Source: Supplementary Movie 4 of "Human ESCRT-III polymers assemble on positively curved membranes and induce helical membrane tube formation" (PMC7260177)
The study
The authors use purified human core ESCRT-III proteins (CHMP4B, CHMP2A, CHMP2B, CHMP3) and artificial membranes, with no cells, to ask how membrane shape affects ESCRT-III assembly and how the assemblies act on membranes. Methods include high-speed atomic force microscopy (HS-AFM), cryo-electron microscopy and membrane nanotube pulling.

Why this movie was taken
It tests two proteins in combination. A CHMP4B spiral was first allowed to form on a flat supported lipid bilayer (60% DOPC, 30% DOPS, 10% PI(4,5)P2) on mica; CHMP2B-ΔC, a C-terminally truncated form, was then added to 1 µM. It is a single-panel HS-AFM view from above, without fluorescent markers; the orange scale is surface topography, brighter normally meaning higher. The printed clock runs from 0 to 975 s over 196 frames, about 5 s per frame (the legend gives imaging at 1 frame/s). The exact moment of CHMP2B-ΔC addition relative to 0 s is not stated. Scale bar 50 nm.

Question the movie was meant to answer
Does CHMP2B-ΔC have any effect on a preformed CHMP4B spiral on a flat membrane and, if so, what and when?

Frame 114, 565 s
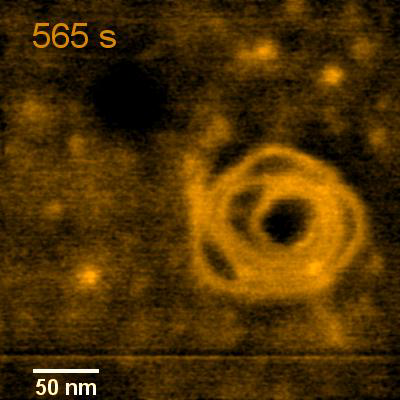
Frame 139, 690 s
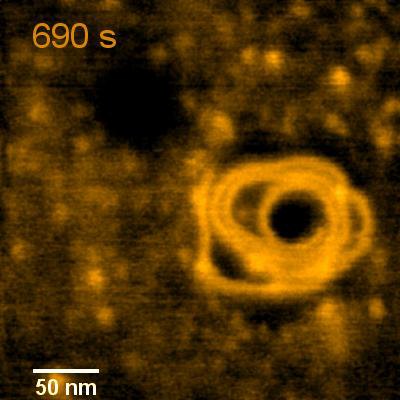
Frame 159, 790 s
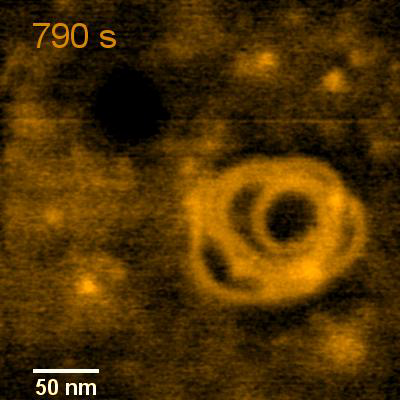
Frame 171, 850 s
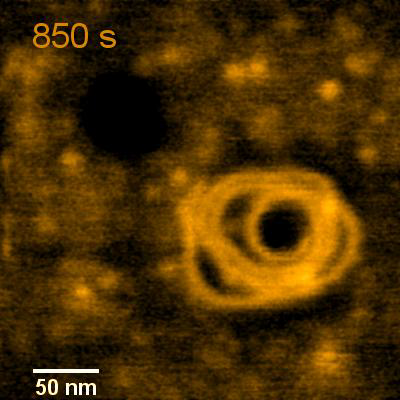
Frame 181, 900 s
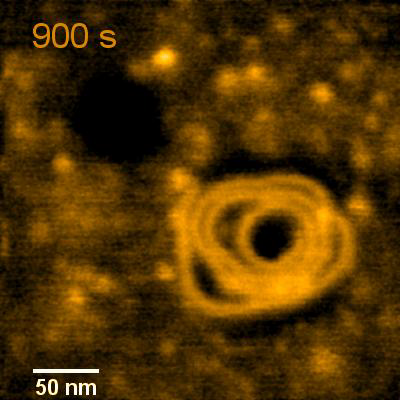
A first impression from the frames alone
Inner crescent floor stands higher than the lumen and the narrower outer pocket. In sharp frames (555, 690-695, 750, 850-900 s) the wider inner crescent is only intermediate in height, while the lumen and the narrower pocket by the splayed flank are much lower. A blunt tip should make the narrower pocket the shallower one, so tip width does not explain this. The floor is also uneven, with a fainter raised patch at 690-750 s and a possible bridge at 850 s. Inference: the crescent may hold mobile CHMP4B strands, CHMP2B-ΔC, or membrane bulged between bundles.

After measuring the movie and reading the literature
Gap in a loosened spiral looks partly filled
In one protein spiral loosened by a second ESCRT protein, the gap between turns looks higher than the central hole and, late in the movie, has a slightly raised spot across it, but imaging effects could account for much of this and the material is unidentified.

What cannot be tested comes first. The movie gives no raw heights, no trace and retrace, and no label, and it is the only movie of CHMP2B on a flat spiral. Everything here is one spiral.

When CHMP2B-ΔC is present, the inner turns blur and gather into bundles, leaving a lumen, a crescent beside it and a pocket at the outer flank. On the displayed scale the crescent floor is above the lumen in 85 of 85 frames and above the pocket in 80 of 85, by roughly 0.6-1 nm in sharp blocks (approximate nm from the bar in Supplementary Fig. 6F). The lumen is clipped, so its depth is a lower limit.

The first reader's argument is weaker than it looked. The crescent reads below the bilayer on its left, so it is not raised above open membrane. Crescent and pocket are about equally wide. Other gaps are deeper when wider. Referencing to bilayer in the same rows roughly halves the sharp-frame difference and leaves little in blurred blocks. In untreated Movie 1 the lumen also reads above outside membrane, so an enclosed floor can look raised without CHMP2B.

The floor is uneven, as reported, but only late. With fixed rows and single frames, a raised spot exceeds both neighbouring low points in 48 of 58 frames from frame 139, against 1 of 27 earlier; the pocket gives 0 of 85. A narrower stretch of the crescent reads lower, so gap width alone does not make the spot. Same-row bilayer referencing reduces it to 27 of 58 frames, although that bilayer carries speckles and the rim height is nearly constant across the rows. An earlier box measurement found no difference, and temporal variation shows no mobile strand.

Inference: protein may remain in the gap, perhaps part of a CHMP4B turn, since unresolved turns filled this area before it opened. The spot is absent between frames 112 and 138, so that link is not shown. A CHMP2B deposit or line offsets are alternatives; a membrane bulge is unlikely on mica.

The paper shows the crescent at 900 s and similar gaps in other spirals, but describes only lost regularity, spacing and core width; Supplementary Fig. 8A has no height information. The nearest outside paper I opened follows sinking centres of Snf7 spirals on soft support. What remains is a weak, late detail of a known disordering.

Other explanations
1. Tip/feedback limits and display scaling: about 0.5 for most of the crescent-pocket offset. For: depth follows width in the non-crescent gaps (Spearman -0.78), widths nearly equal, higher walls round the crescent, offset roughly halved by same-row referencing, and Movie 1 has a lumen above outside membrane without CHMP2B (112-149 vs 7-40). Against: at its minimum width the crescent is, if anything, shallower than the width trend predicts by 31 units, equal to one residual SD (31.5), so not significant. Both tip simulations were uninformative.
2. Row offsets from line flattening: about 0.25 for the raised spot. For: referencing shrinks it. Against: rim height is nearly unchanged across those rows (303-314), and the reference bilayer carries speckles of its own.
3. Parachuting: unlikely but untested without trace/retrace. Outer edge slopes similar, lumen walls asymmetric.
4. CHMP2B-ΔC deposit: 0.2. Speckles appear on the bilayer, none is identified.
5. Membrane bulge: 0.05. Rigid mica, and floor not above outside membrane.

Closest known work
Nearest outside paper opened: PMC9023468 (passages). Same: HS-AFM of spiral height changes, also after Vps2/Vps24. Differs: yeast Snf7 on soft support, innermost ring leaves the plane and the centre sinks; nothing on gaps between bundles in the passages read. Source PMC7260177 (opened): same movie, intermediate gaps visible in Fig. 3c and Supplementary Fig. 6F-G but not described. PMC8033747 (passages): CHMP2B networks roughen vesicles, making a deposit plausible; no spiral gaps. PMC8143795 (passages): Vps24-Vps2 bundle Snf7 laterally; no floor heights. PMC10538557 (opened): no match for AFM, height or bundle. What is left as new: only the description of a weak late raised spot inside one gap. Mierzwa 2017 and Chiaruttini 2015 were not returned by searches, so unchecked.

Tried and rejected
First reader's width argument: rejected. Raised above open membrane: rejected. First tip-dilation test: invalid by construction. Blocking test with parabolic tips 3-30 nm: inconclusive. Fixed patch-versus-upper boxes: patch higher in only 21/85 frames, same-row corrected median 0.4; the boxes caught the walls, but it is a negative result. Mobile strand by temporal SD: no excess. My first saddle count (74/85) used a searched position and 3-frame medians; fixed rows in single frames narrowed it to frames 139-196. Black disc as depth reference: clipped or near zero.

